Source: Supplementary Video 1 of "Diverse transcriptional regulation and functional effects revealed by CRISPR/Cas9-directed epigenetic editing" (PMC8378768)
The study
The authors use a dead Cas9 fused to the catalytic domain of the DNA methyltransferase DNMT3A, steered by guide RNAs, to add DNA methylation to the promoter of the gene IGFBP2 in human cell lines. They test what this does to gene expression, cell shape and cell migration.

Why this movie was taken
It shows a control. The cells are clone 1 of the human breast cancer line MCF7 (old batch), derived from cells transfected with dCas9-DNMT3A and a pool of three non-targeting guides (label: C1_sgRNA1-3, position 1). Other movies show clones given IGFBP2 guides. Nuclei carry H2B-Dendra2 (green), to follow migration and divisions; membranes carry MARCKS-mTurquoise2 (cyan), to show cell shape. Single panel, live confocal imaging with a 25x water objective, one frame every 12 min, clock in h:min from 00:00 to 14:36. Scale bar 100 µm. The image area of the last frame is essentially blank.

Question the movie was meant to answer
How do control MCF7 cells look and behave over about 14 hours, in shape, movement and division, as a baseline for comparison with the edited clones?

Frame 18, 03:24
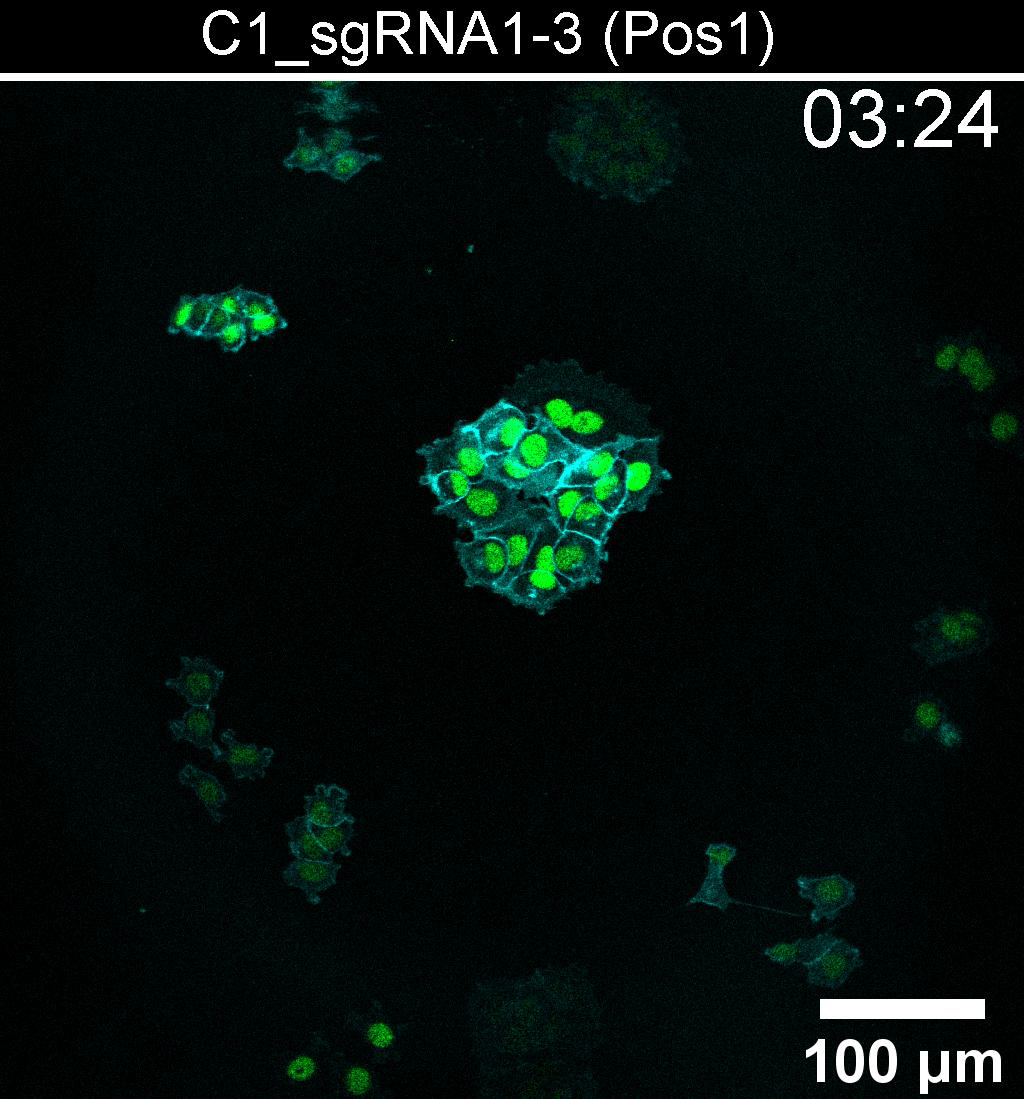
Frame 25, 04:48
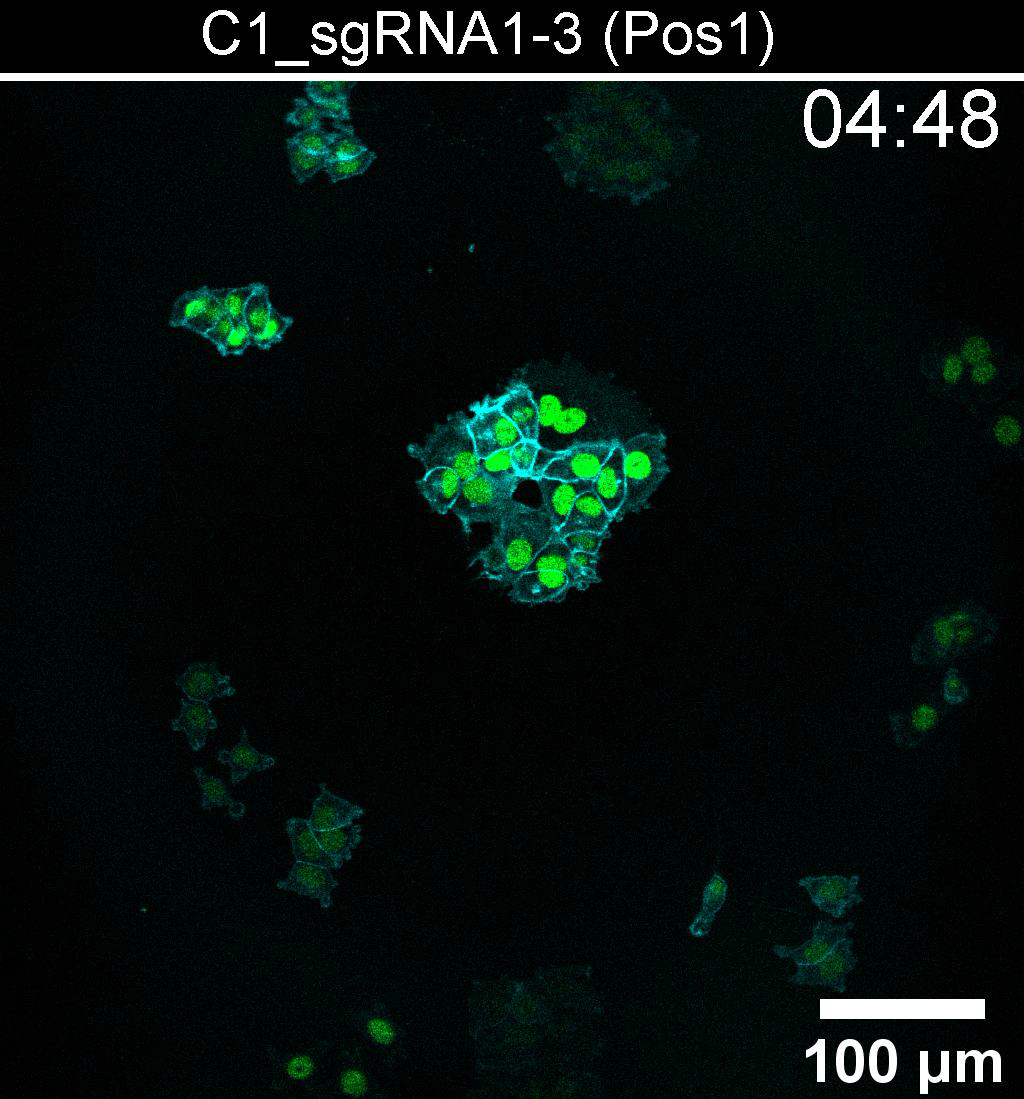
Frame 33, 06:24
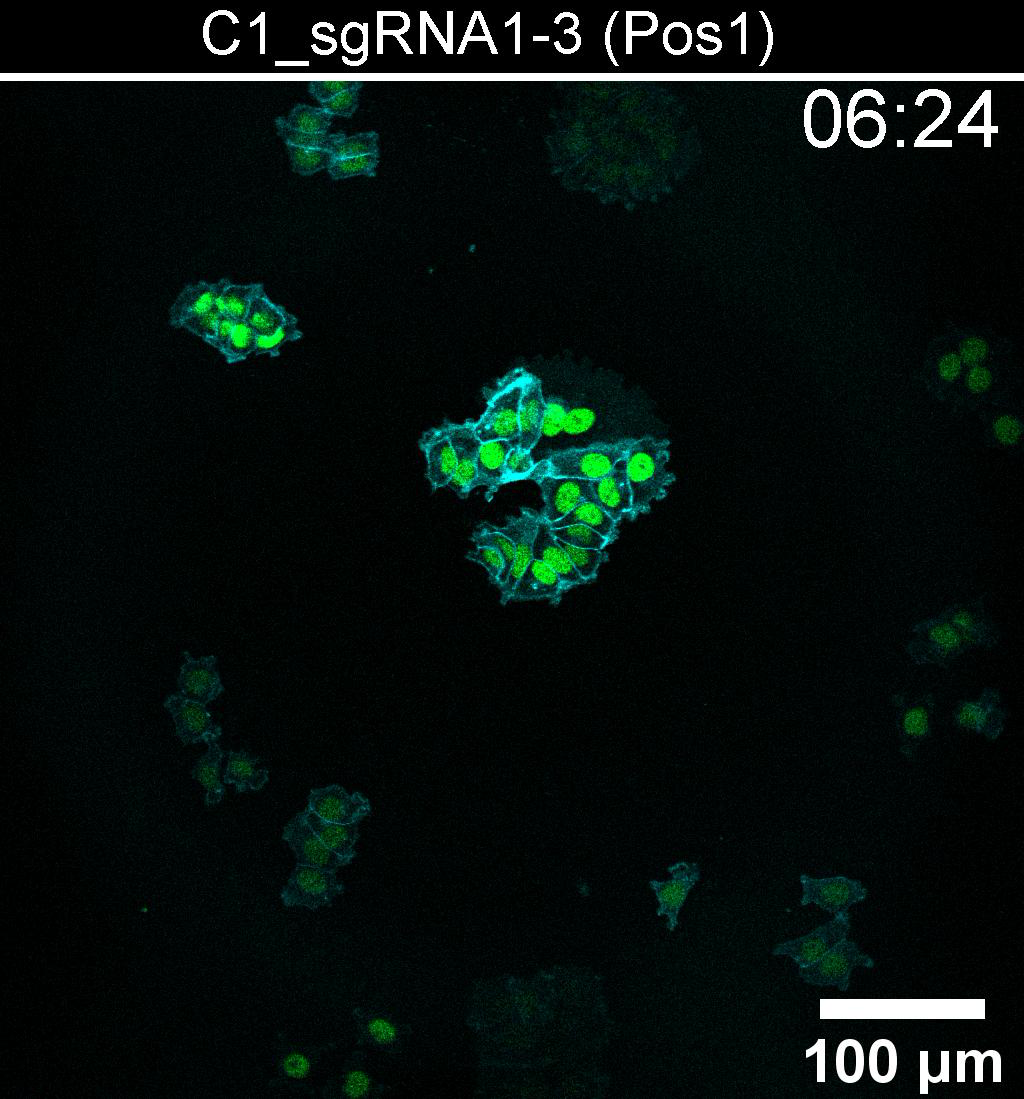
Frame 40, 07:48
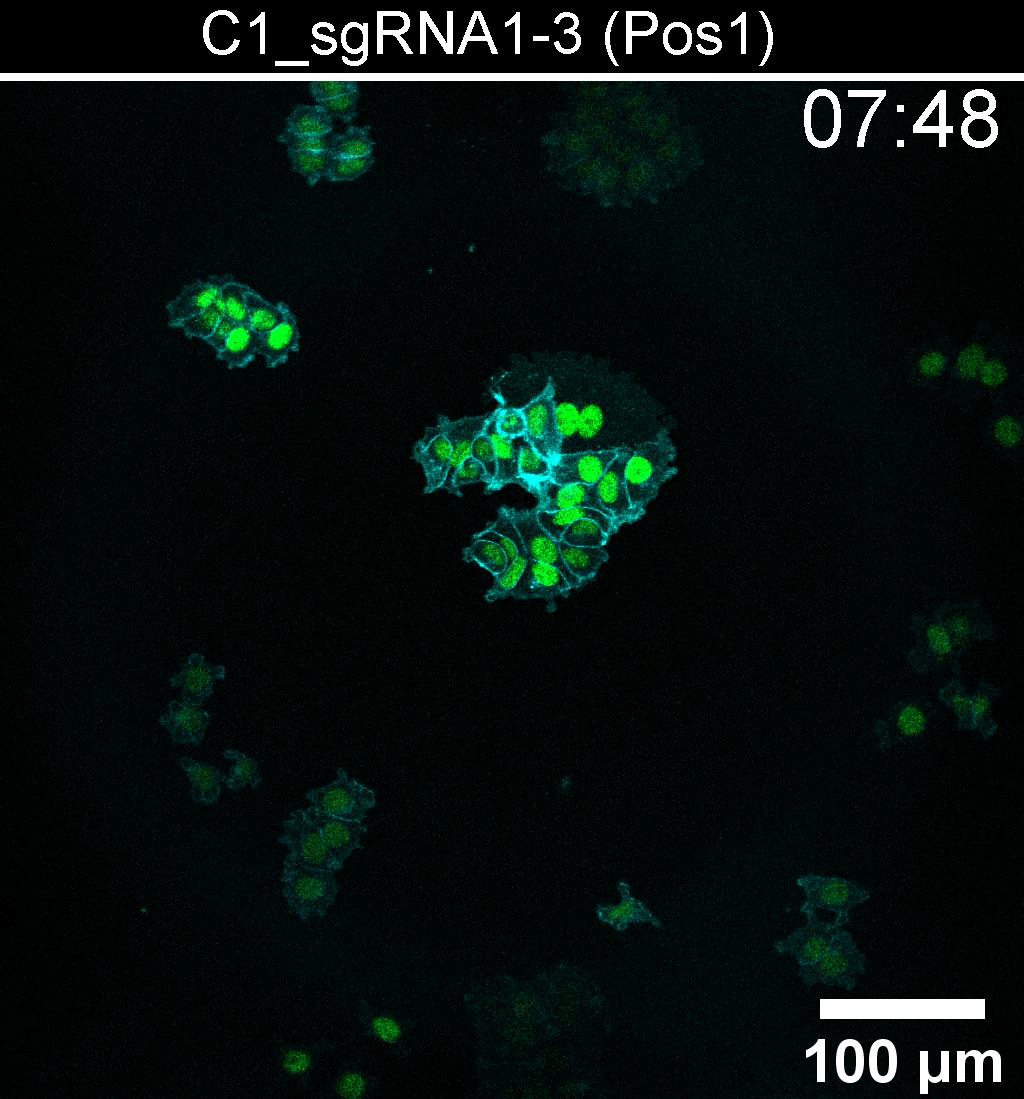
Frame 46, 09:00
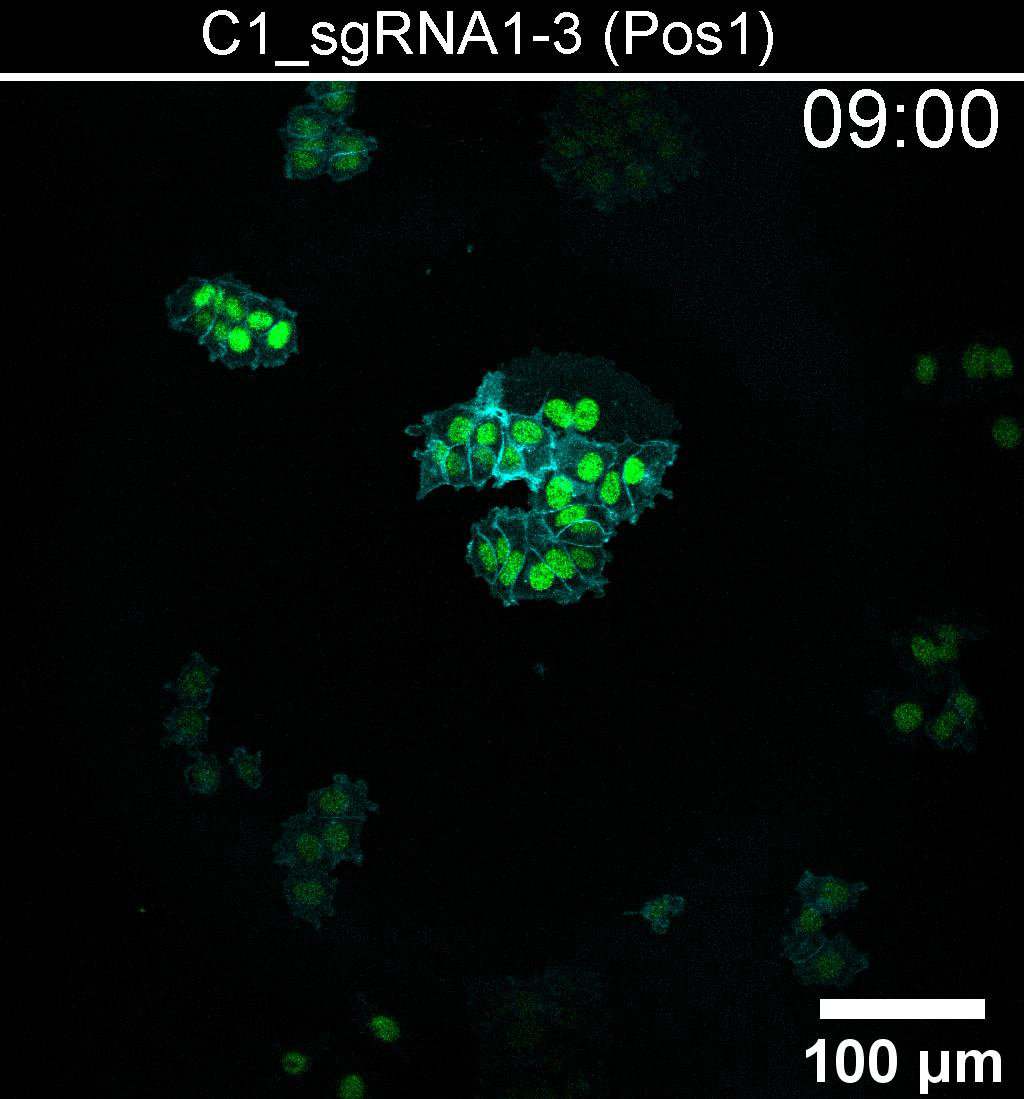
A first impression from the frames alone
A nucleus bends into a crescent around a rounded neighbour, then becomes oval again: possible transient cell-in-cell structure. From about 05:24 to 07:00 one very bright nucleus is curved like a crescent, with its concave side toward a rounded profile holding a dimmer nucleus. By 07:24 to 07:48 it is oval again and both nuclei remain in the island. Established knowledge: MCF7 cells can form entotic cell-in-cell structures, and a crescent host nucleus pushed aside by an inner cell is a classic sign. Inference: one cell may have been partly or fully enclosed and later released or uncovered. Crowding against a round neighbour in one optical plane would look similar. The background and notes do not mention this. If real, it matters for counting cells and for judging loosened contacts in edited clones.

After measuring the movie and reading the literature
Nucleus dented by a neighbouring cell, then recovers
In one small island of control breast cancer cells, one nucleus became a crescent against the bulging side of the next cell for about an hour and a half and then oval again; the single image plane shows two touching neighbours, not one cell inside the other, but cannot show what lies above or below.

What cannot be tested comes first: the movie is one optical plane, with no stack, so nothing here shows what lies above or below these cells. This is also one event in one island.

Within those limits the bending is real. Nucleus H is oval at 04:12 (solidity 0.96), crescent-shaped in 9 of 9 frames from 04:48 to 06:24 (lowest 0.75), and oval by 07:12 (0.95), staying so. Raw green shows the same course. The concave side faces the rounded lower end of a neighbour, N.

The step from bent nucleus to cell inside a cell is not supported. In all 9 crescent frames N's upper-right membrane lies only 1.8-3.1 um from the outer edge of the island, as at an ordinary free edge; its left side meets other cells. N's pointed tip reaches the outline in about 5 of the 9 frames. Against my reading, in the other 4 a faint lamella of unknown owner extends past the tip, H's own lamella climbs N's lower right flank, and a very thin rim could be missed. N and H already touch in every viewed frame from 01:24, and H's nucleus is flattened against N in some of them, so the crescent looks like the deepest point of a long contact. No chromosome condensation is seen in N in 36 of 36 frames, and no vacuole, shrinkage or death.

H's in-plane signal falls by half to two thirds and recovers, unlike two imperfect comparison nuclei. I infer that N partly overrides H, denting and tilting its nucleus. Force and cause are untested.

In the clone 10 movie one doublet has a bright ring within a fainter outer outline and a flattened nucleus at the rim. It is probable cell-in-cell, not proven, since the outer rim is not clear all round in every frame. It is a useful contrast, not evidence about editing. The same event was seen in 0 of 3 other movies, but my automated search missed the known case, so absence is not established.

The paper's passages and supplements do not mention it. Figure 4C holds one unmarked profile resembling cell-in-cell in control clone 2. The nearest paper opened describes adherent MCF7 entosis with crescent outer nuclei and inner-cell exit in 4 of 13; another links MCF7 entosis to mitosis. What is left as new is one timed dent and recovery, of low interest.

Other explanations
1) Complete enclosure and release: about 3%. For: crescent nucleus, MCF7 line, faint lamella past N's tip in frames 30-33. Against: N's upper flank near the free edge in 9 of 9 frames, contact with other cells, no vacuole, junction before and after. 2) Partial or abortive engulfment: about 9%. For: H's lamella on N's lower right flank; depth unseen. Against: N is angular, not rounded; long-lasting ordinary contact. 3) Tilt or sectioning with no real bend: about 3%. For: 50-70% loss of in-plane signal. Against: concave edge still follows N at frames 32-33 when signal has partly returned. 4) N rounding for mitosis: under 1%. No chromosome condensation seen in 36 of 36 frames 8-43, though N is dim. 5) Display saturation or compression: unlikely, as two channel treatments agree; it limits fine detail.

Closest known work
Nearest opened: PMC5624876: adherent MCF7 entosis in 1.5-2% of cells, crescent outer nucleus, 4 of 13 inner cells exited; stages about 1, 7, 3, 3 and >24 h. Same: line and crescent nucleus. Differs: a round inner cell in a vacuole, completely covered in electron microscopy; not seen here. PMC5505699 (opened): adherent MCF7 entosis linked to mitosis, partial structures under taxol; no mitosis here. PMC8885815 (opened): reversible entrapment within hours of MDA-MB-231 in RPE1; another cell pair. Not opened, abstracts only: PMC7563411, PMC10907354, PMC12524069, PMC8534218 (entosis or cell-in-cell); PMC11450824 (packed nuclei hinder tissue remodelling in fly embryos). Left as new: only this one timed dent and recovery, a descriptive instance. No opened paper reports a neighbour's dent without engulfment; that it is ordinary is established knowledge and inference.

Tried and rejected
First crops sat too low. The automated crescent search missed this event and returned mostly ordinary or merged nuclei, so its counts are unused. Ray profiles round N were noisy and replaced by distance to the island outline, whose own reference edge was clean in only 21 of 36 points. My first report said N's tip was free throughout; a check narrows this to about 5 of 9 frames, with the upper flank near the edge in 9 of 9. Clone 10 doublet is downgraded from convincing to probable: at frame 73 the ring and outer edge nearly coincide below. Round profiles at frames 1-7 and 60-68 of this island remain unresolved.

